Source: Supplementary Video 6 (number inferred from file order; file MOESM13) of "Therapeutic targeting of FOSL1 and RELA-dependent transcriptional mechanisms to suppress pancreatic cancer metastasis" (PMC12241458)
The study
The authors treat human pancreatic ductal adenocarcinoma cell lines in culture with epidermal growth factor (EGF), tumour necrosis factor alpha (TNFα), both, or vehicle, and follow single cells over time with automated tracking software.

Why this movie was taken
It is the EGF-only condition for the L3.6pl line, one of a set with vehicle, TNFα and combined treatment. It is a single panel: bright objects on a dark background, overlaid with coloured outlines and trailing lines. These appear to be the software's detected objects and their tracks, with colours apparently separating individual tracks rather than reporting a marker. The fluorescent label is not named in the available text. The paper gives 10x magnification and one image every 15 min over 48 h for the AsPC-1 assay; this file has 97 frames, which does not match that (about 193 expected), so the interval and duration here are uncertain. No clock or scale bar is visible.

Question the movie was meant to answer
How do individual L3.6pl cells behave over time in the presence of EGF alone, and how much do they move?

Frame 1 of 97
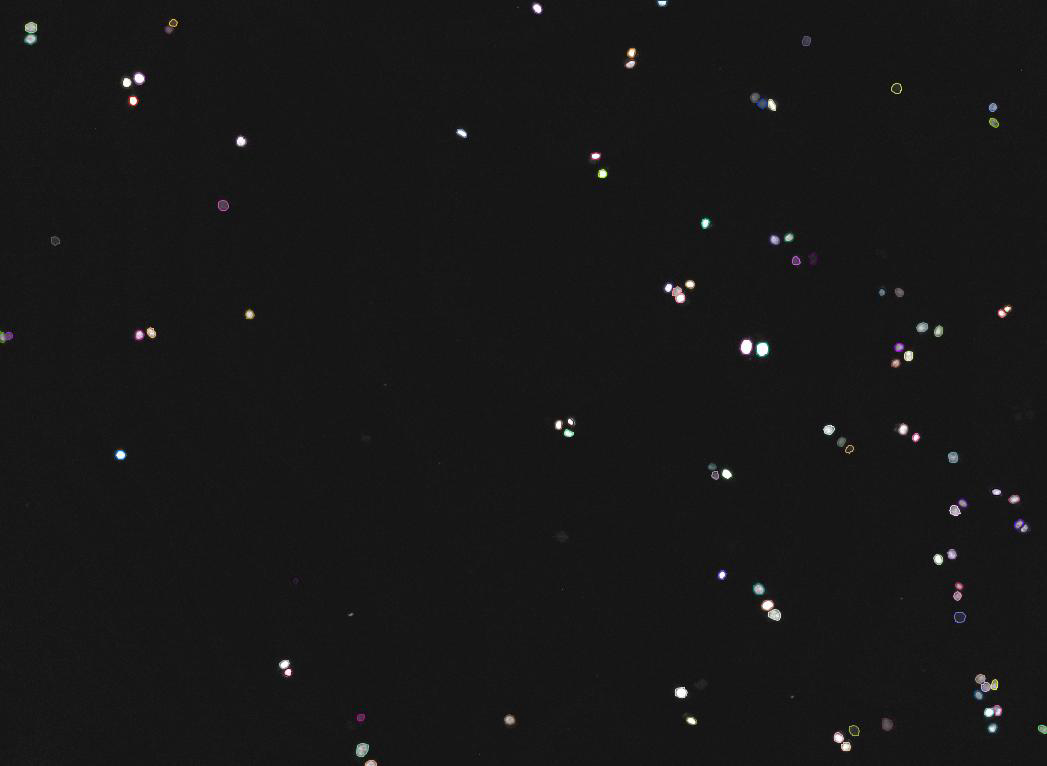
The cells are L3.6pl, a metastatic human pancreatic cancer line, plated sparsely and given EGF alone. In epithelial cells generally, EGF binding pairs EGFR molecules and activates their kinases. This feeds RAS-ERK and PI3K-AKT signalling, which can push cells into division and, by driving actin protrusion and loosening adhesions, into migration. Pancreatic cancers usually carry mutant KRAS, so part of this pathway may already be running without ligand. The movie asks how far EGF, without TNFα, makes individual cells move, and it can also show whether they divide, die or stay with their neighbours.

At the start, the population is a scatter of singles, pairs and groups of three or four, denser on one side of the field. The close pairs are probably recent sisters or cells held together by epithelial contacts; one frame cannot separate these. Each cell appears as a compact, round to oval body, probably its nucleus, although the label is unnamed. If so, the cell edges and any protrusions are invisible, and movement will be read from nuclear displacement. Brightness differs widely between cells, which probably reflects uneven label expression or uptake rather than EGF response. No tracks trail behind the cells yet, so this is the positional baseline and says nothing about motility.

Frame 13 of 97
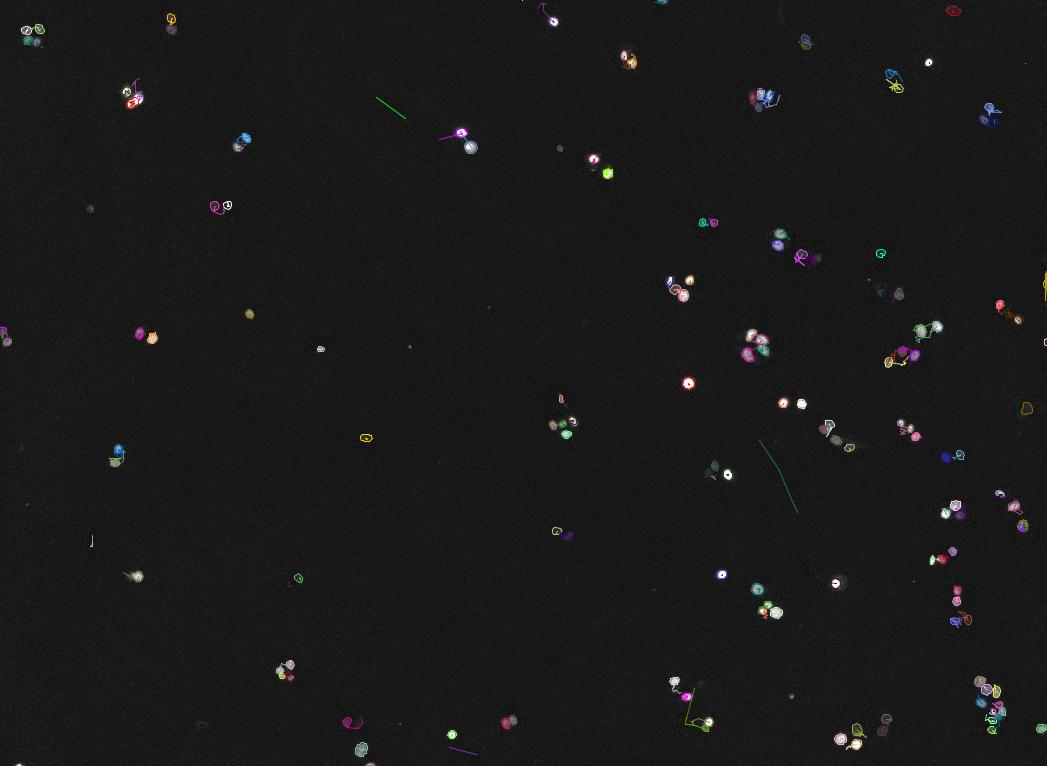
The L3.6pl cells are mostly dividing rather than travelling. Several singles spread across the field have become close pairs. The bright pair in the denser region became a cluster of four within a few frames, both members dividing at nearly the same time. That near-synchrony suggests they were sisters sharing cell-cycle timing, and it supports reading many of the starting pairs as recent sisters. The daughters there are dimmer, probably because they share the label and flatten after mitosis. EGF-driven ERK and AKT signalling could promote this cycling, but mutant KRAS or serum could too; only the vehicle movie can separate them.

Attached cells shift and rotate around their neighbours, leaving short, kinked tracks, and most groups stay together, probably through retained adhesions. The few long, straight tracks belong to bright, round bodies that appear abruptly and jump between frames. These are probably loosely attached or floating cells carried by the medium, so they should not count as EGF-driven migration. Other compact newcomers stay put, probably having settled.

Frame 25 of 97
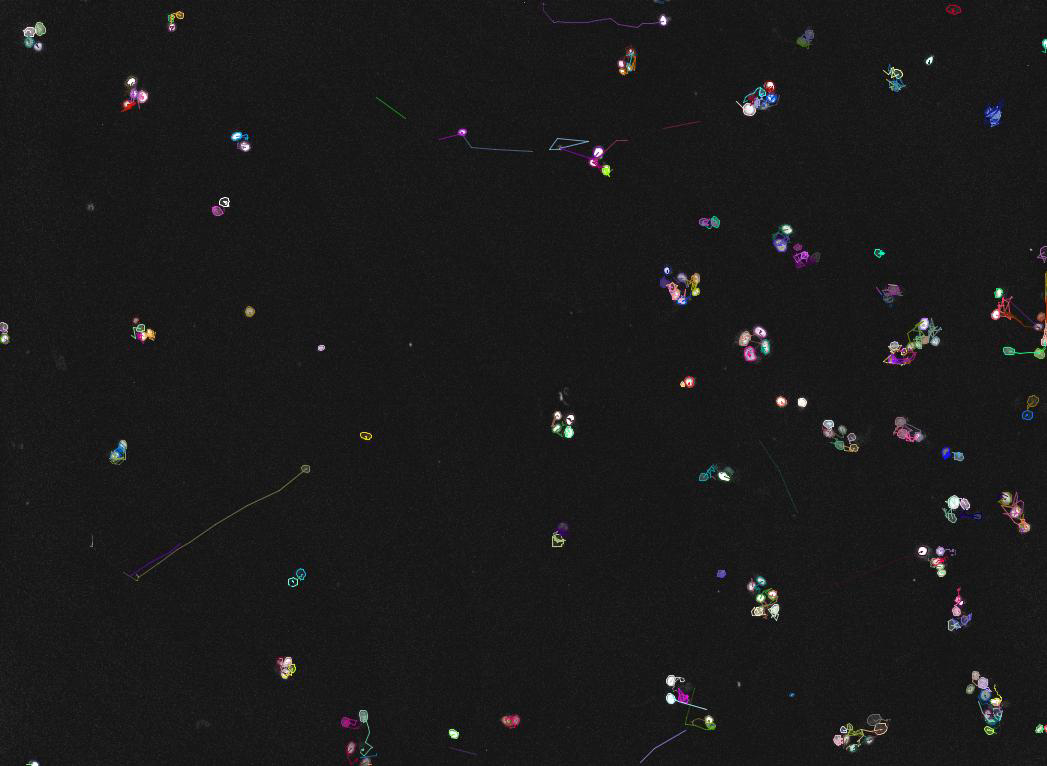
Two behaviours now separate: most L3.6pl cells keep dividing and jostling inside cohesive groups, while a few bodies cross open ground alone or as a pair. Grouped cells pack their short tracks into tangles, gaining little net displacement, probably because cadherin contacts turn each cell's protrusion into rotation around its neighbours. Division continues: a dim single and another near the dense edge each become pairs, and one small cluster gains several members.

One bright, round body crosses a large gap, slips past a small group without stopping and comes to rest against a multicellular group, so groups may grow by capture as well as division. On the sparse side, a bright body that arrived earlier dims sharply and resolves into two dim bodies. They set off side by side, keeping their spacing, at roughly one to three nuclear diameters per frame; later a single outlined body continues, then pauses. Two touching bodies moving in parallel fit passive carriage of a loosely attached pair at least as well as crawling, and several travellers head toward the denser side, as a shared current would make them. Tracking breaks the longest journey into fragments, understating its distance. EGF's contribution still needs the vehicle comparison.

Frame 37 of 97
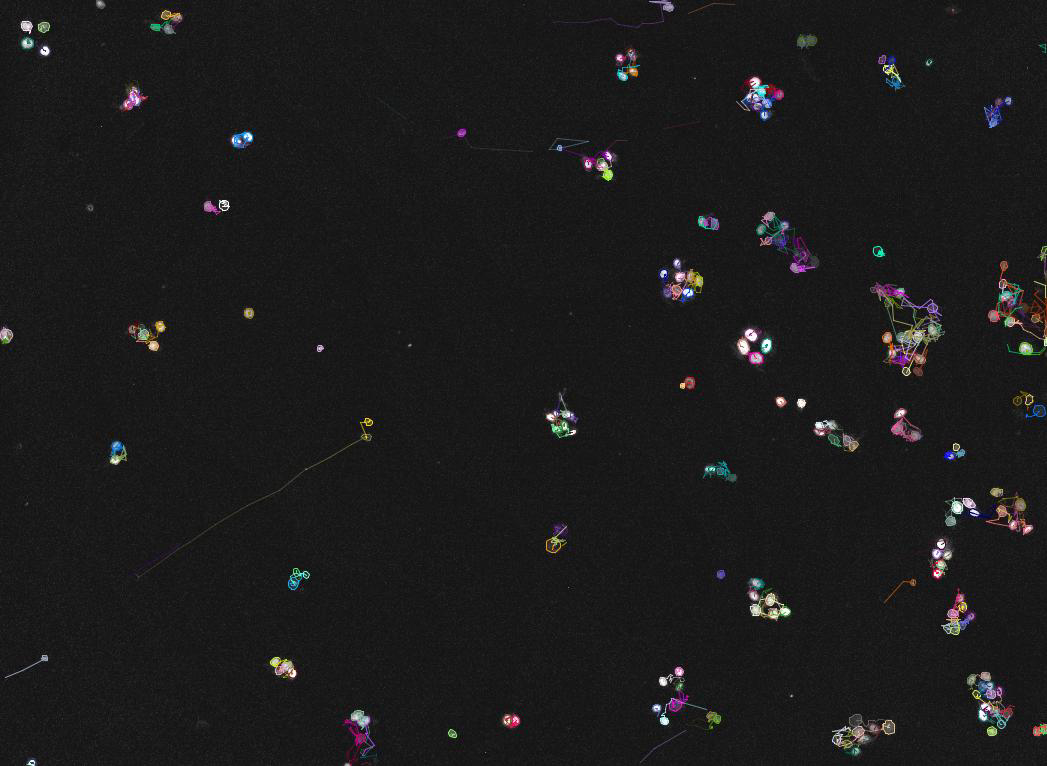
Growth and local crawling are joining neighbouring L3.6pl groups together. On the dense side, two clusters add cells and bridge the gap between them, until their tracks form one broad tangle; a smaller pair of clusters nearby also closes up. Cells there probably protrude, meet and form new contacts. Some long straight links inside the tangle may be tracker identity swaps, which would exaggerate movement.

The dim traveller on the sparse side resumes after its pause, reaches a stationary single, which shifts slightly aside, and then stays beside it. If it crawls, contact inhibition of locomotion or adhesive capture could end its travel; a drifting body lodging against an attached cell would look the same.

Several small groups gain a member, consistent with division, yet a bright four-cell group keeps its number and arrangement, and two compact singles neither move nor divide. Same-dish cells thus differ widely under EGF. Two bodies that suddenly enter or jump late are probably drifting.

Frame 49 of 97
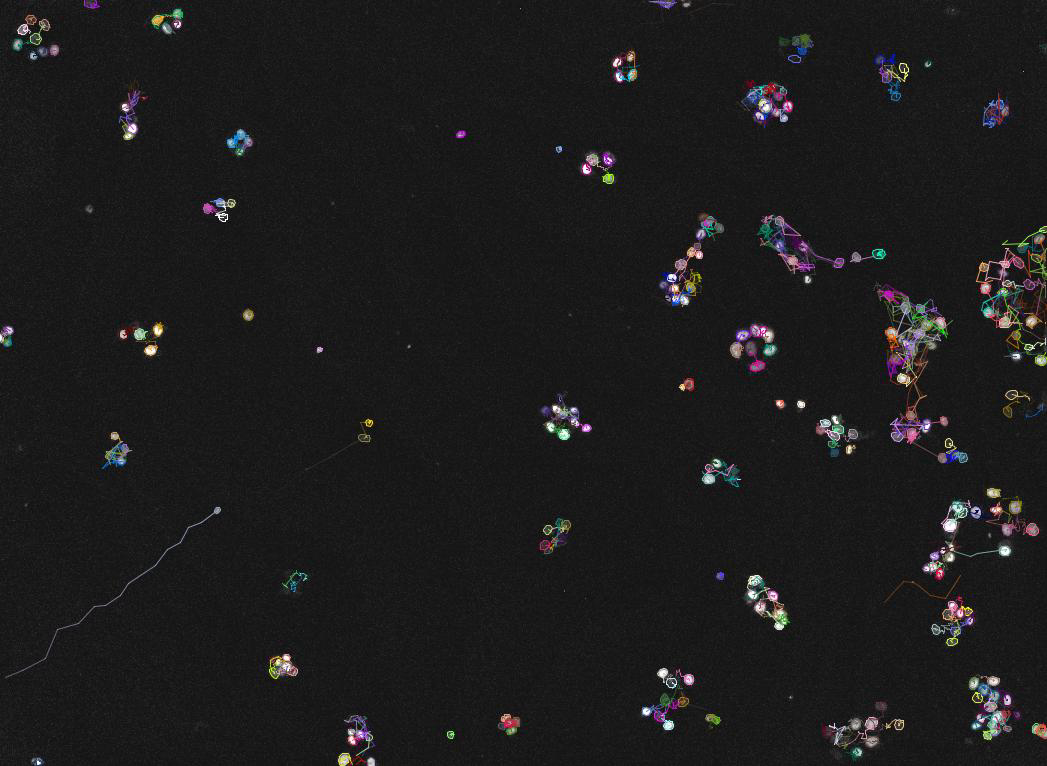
Cell division is now the main source of group growth, and the bright four-cell group, quiet until now, was between divisions. Its members condense and divide within about five frames of each other, giving eight cells, some dimmer than their parents. The four-cell group on the far sparse side also gains members. These near-synchronous rounds suggest each group is a clone sharing cell-cycle timing, while the two compact singles still neither divide nor move.

Groups also link up. Cells spread in single file from one cluster to a neighbouring pair, probably protruding and crawling outward without fully losing adhesion. Beside another cluster, one and then two dim cells occupy the gap toward a nearby single in the last two frames, too briefly to call a bridge. A bright cell does separate from its cluster, so departure occurs too, but it is round with an out-of-focus halo and moves in jumps between rests, more like a loosely attached cell than one scattering by crawling.

The late-entering body advances across open space along a slightly winding path, in nearly the same direction as the earlier dim traveller. A repeated heading fits gentle flow as well as persistent crawling, and EGF's role still needs the vehicle movie.

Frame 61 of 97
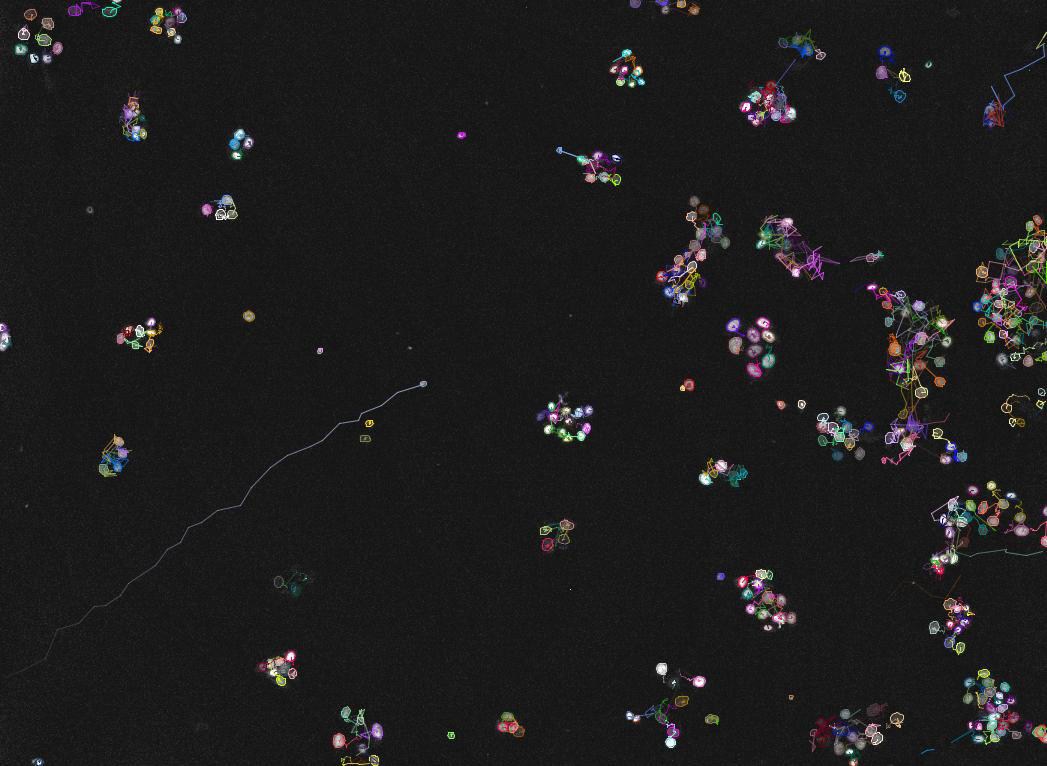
L3.6pl groups keep expanding by division, and daughters spread apart within their groups. A four-cell clone keeps its number for most of the interval, then gains several members in the last few frames, further supporting shared cell-cycle timing. The recently divided group of eight opens from a tight ring into more widely spaced, larger nuclei. Its cells probably re-flatten after mitosis and crawl outward while staying in contact.

Full departure remains rare: the bright cell separating from its cluster leaves the field. The long-distance traveller reaches the stationary pair, slows briefly, then continues past without moving either member. Contact therefore does not always end travel; brief contact followed by release fits weak adhesion, but its speed, far above that of grouped cells, keeps drift possible.

The dim cells that had entered the gap between one cluster and a nearby single do not hold it: the gap is open again almost at once, so they formed no lasting link. The isolated compact bodies remain static, so EGF alone does not mobilise them.

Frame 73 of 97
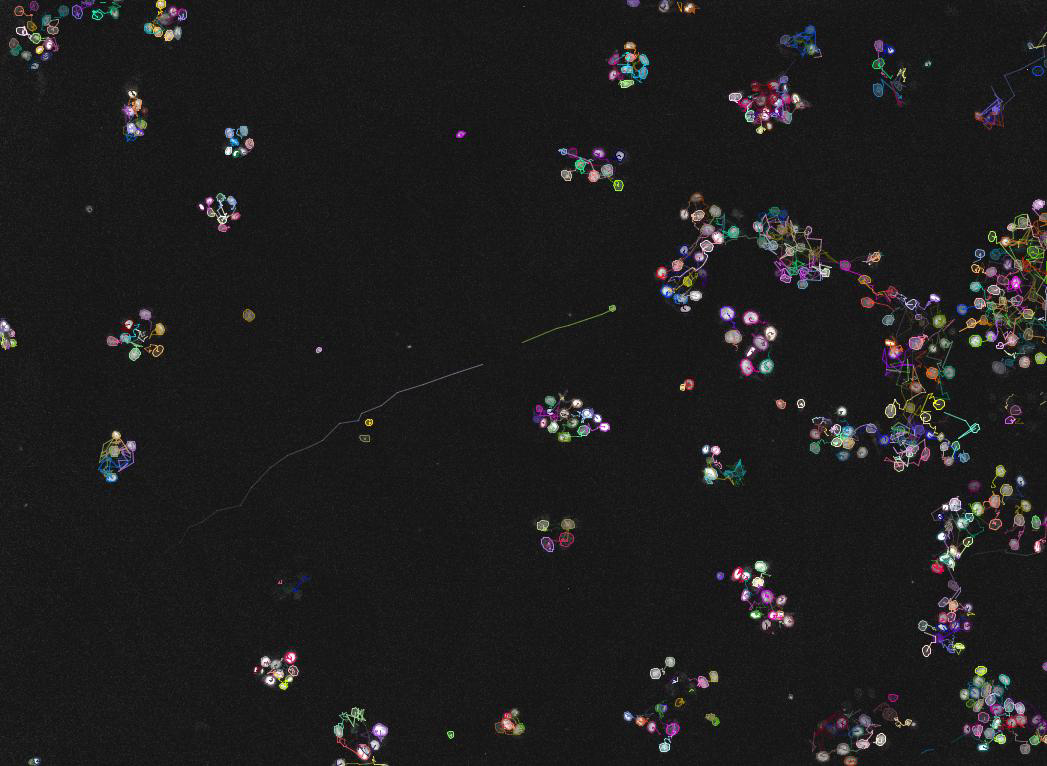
Outward crawling and division are knitting the denser L3.6pl groups into a nearly continuous, branching chain. Cells file from the two upper clusters toward each other and toward the large tangle, narrowing both gaps, while cells lower down bridge neighbouring groups. This looks like collective spreading: edge cells probably protrude into open space while keeping contacts behind them. Bridges that last would distinguish this from the reversible extension I noted earlier.

Clonal growth continues: two four- or five-cell groups on the sparse side become clusters of about seven or eight. Within the bright group of about eight, one central nucleus becomes a small, bright bar late on, probably condensed mitotic chromatin, which supports a nuclear label.

The long-distance traveller moves fast at first, then slows and stops in open space, short of the nearest cluster, so stopping does not require cell contact. It may have lost polarity, or a drifting cell may have settled. The isolated compact bodies remain still.

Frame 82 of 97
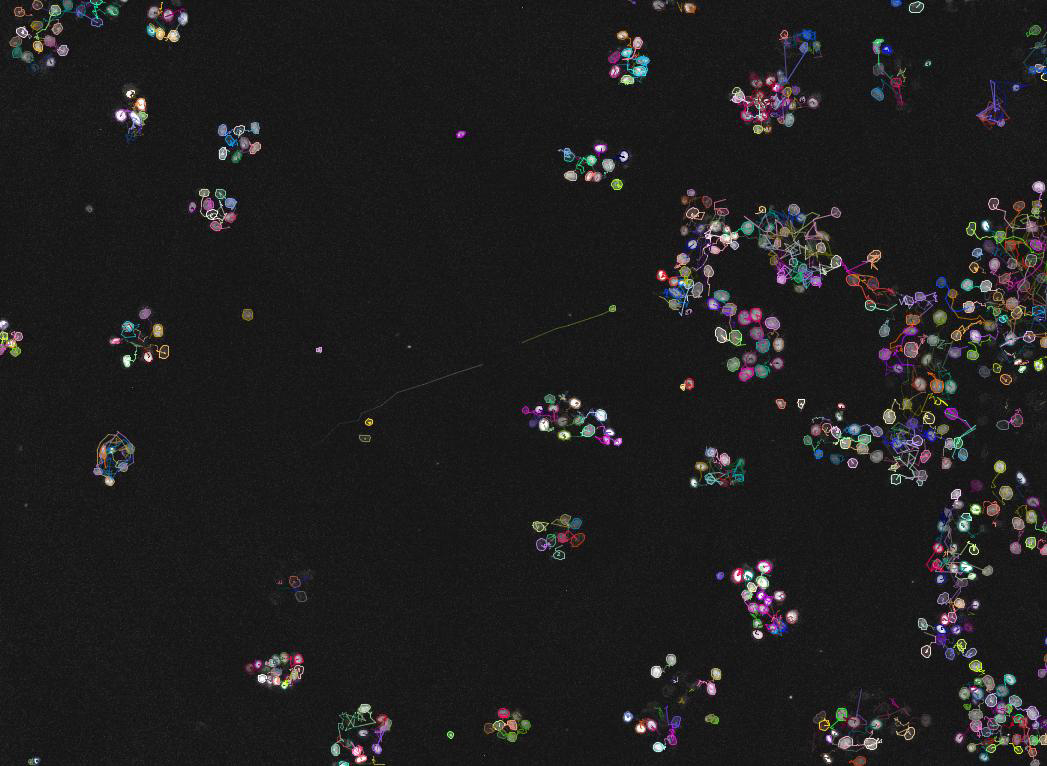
A whole clone goes through another division together, which strengthens the idea of inherited cell-cycle timing. In the bright group of eight, the mitotic bar is followed within about five frames by bars and close pairs throughout the group, then about sixteen smaller-looking, dimmer nuclei that spread apart. Its previous round came about 33 frames ago, a cycle length for this clone. A quiet four-cell group nearby also reaches about seven or eight.

The newly divided clone now nearly touches the cluster above it, probably because daughters re-flatten and crawl into free space. The earlier bridges have held, and the branching chain has merged with the large dense-side population, favouring lasting collective spreading.

On the sparse side, one clone of about four rotates as a unit: its outer nuclei travel in the same sense around a more central one, covering close to half a turn in some five frames. Coordinated protrusion within retained contacts probably produces this rotation without travel. The turning fades as its members begin to round up and divide, perhaps because mitotic cells lose traction. The long-distance traveller and the isolated compact bodies stay put, so EGF alone still yields mostly growth and local movement here.

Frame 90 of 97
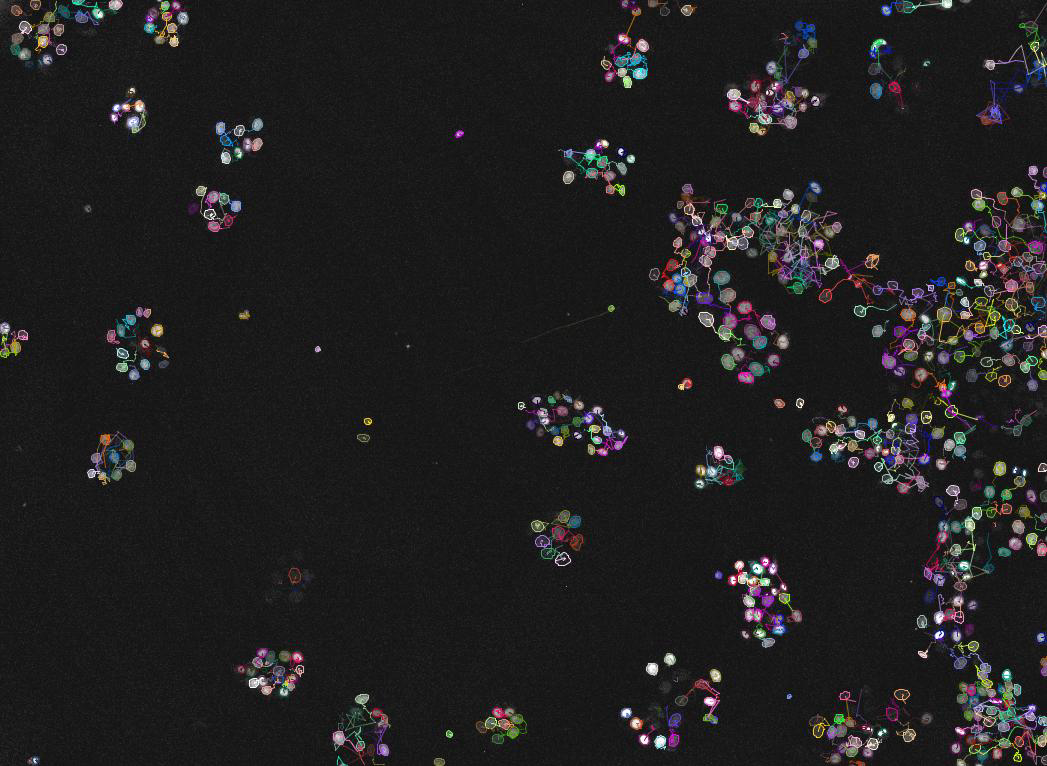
Division is still adding most of the cells, and each clone keeps its own schedule. The elongated group in mid-field goes from about fourteen bright nuclei to roughly twenty smaller, dimmer ones, mostly in the second half of the interval, and a clone above it also gains members. The clone that divided together last time shows no obvious new round; its nuclei stay large and widely spaced. Its upper cells now line up with the cluster above, closing the remaining gap, probably as they flatten and crawl outward while keeping contacts.

The dense population also fills in as small bright bodies, probably mitotic or newly divided cells, appear among larger nuclei. Long straight links there probably include tracker errors at division.

A dim isolated single on the sparse side abruptly becomes smaller and irregular in the last frames. Mitotic condensation or apoptotic shrinkage could explain this; two separating nuclei would favour division. The former long-distance traveller stays stopped, so its fast movement was only transient.

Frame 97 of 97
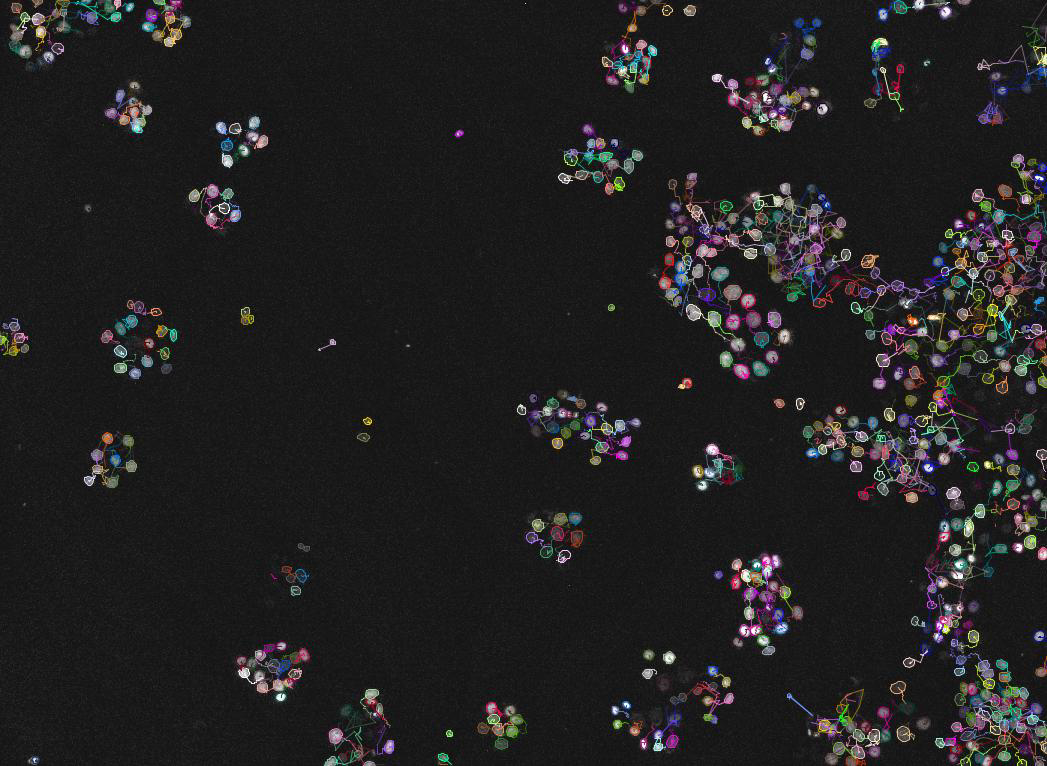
Division keeps driving growth to the end, and the isolated single left unresolved last time now looks mitotic rather than apoptotic, though abnormal. Its irregular, condensed body resolves into three adjacent bodies, one of them smaller, which then enlarge as re-forming nuclei would. It stays condensed for about four frames, longer than the frame or two typical of the bright clone, so this is probably a delayed, three-way mitosis, which cancer cells occasionally undergo [PMC2289843]; a normal division shedding a chromatin fragment is the alternative. A loose bright clone near the lower edge also enters a round, its large nuclei giving way to smaller close pairs. In the dense population, small, very bright, compact bodies among larger nuclei are probably condensed chromosomes or new daughters. The faint clone on the sparse side seems to gain several cells, but some dim nuclei were already there and were probably just newly detected.

The recently divided mid-field clone loosens as daughters probably re-flatten and crawl outward, while the earlier bridges persist. One long-static compact body appears to jump once, more like passive displacement than crawling. The former traveller stays put.

In EGF alone, these cells mainly proliferate and spread locally as cohesive clones, with wide gaps between sparse groups. The vehicle movie also ends in cohesive, dividing clones, so much of this growth does not depend on added EGF.

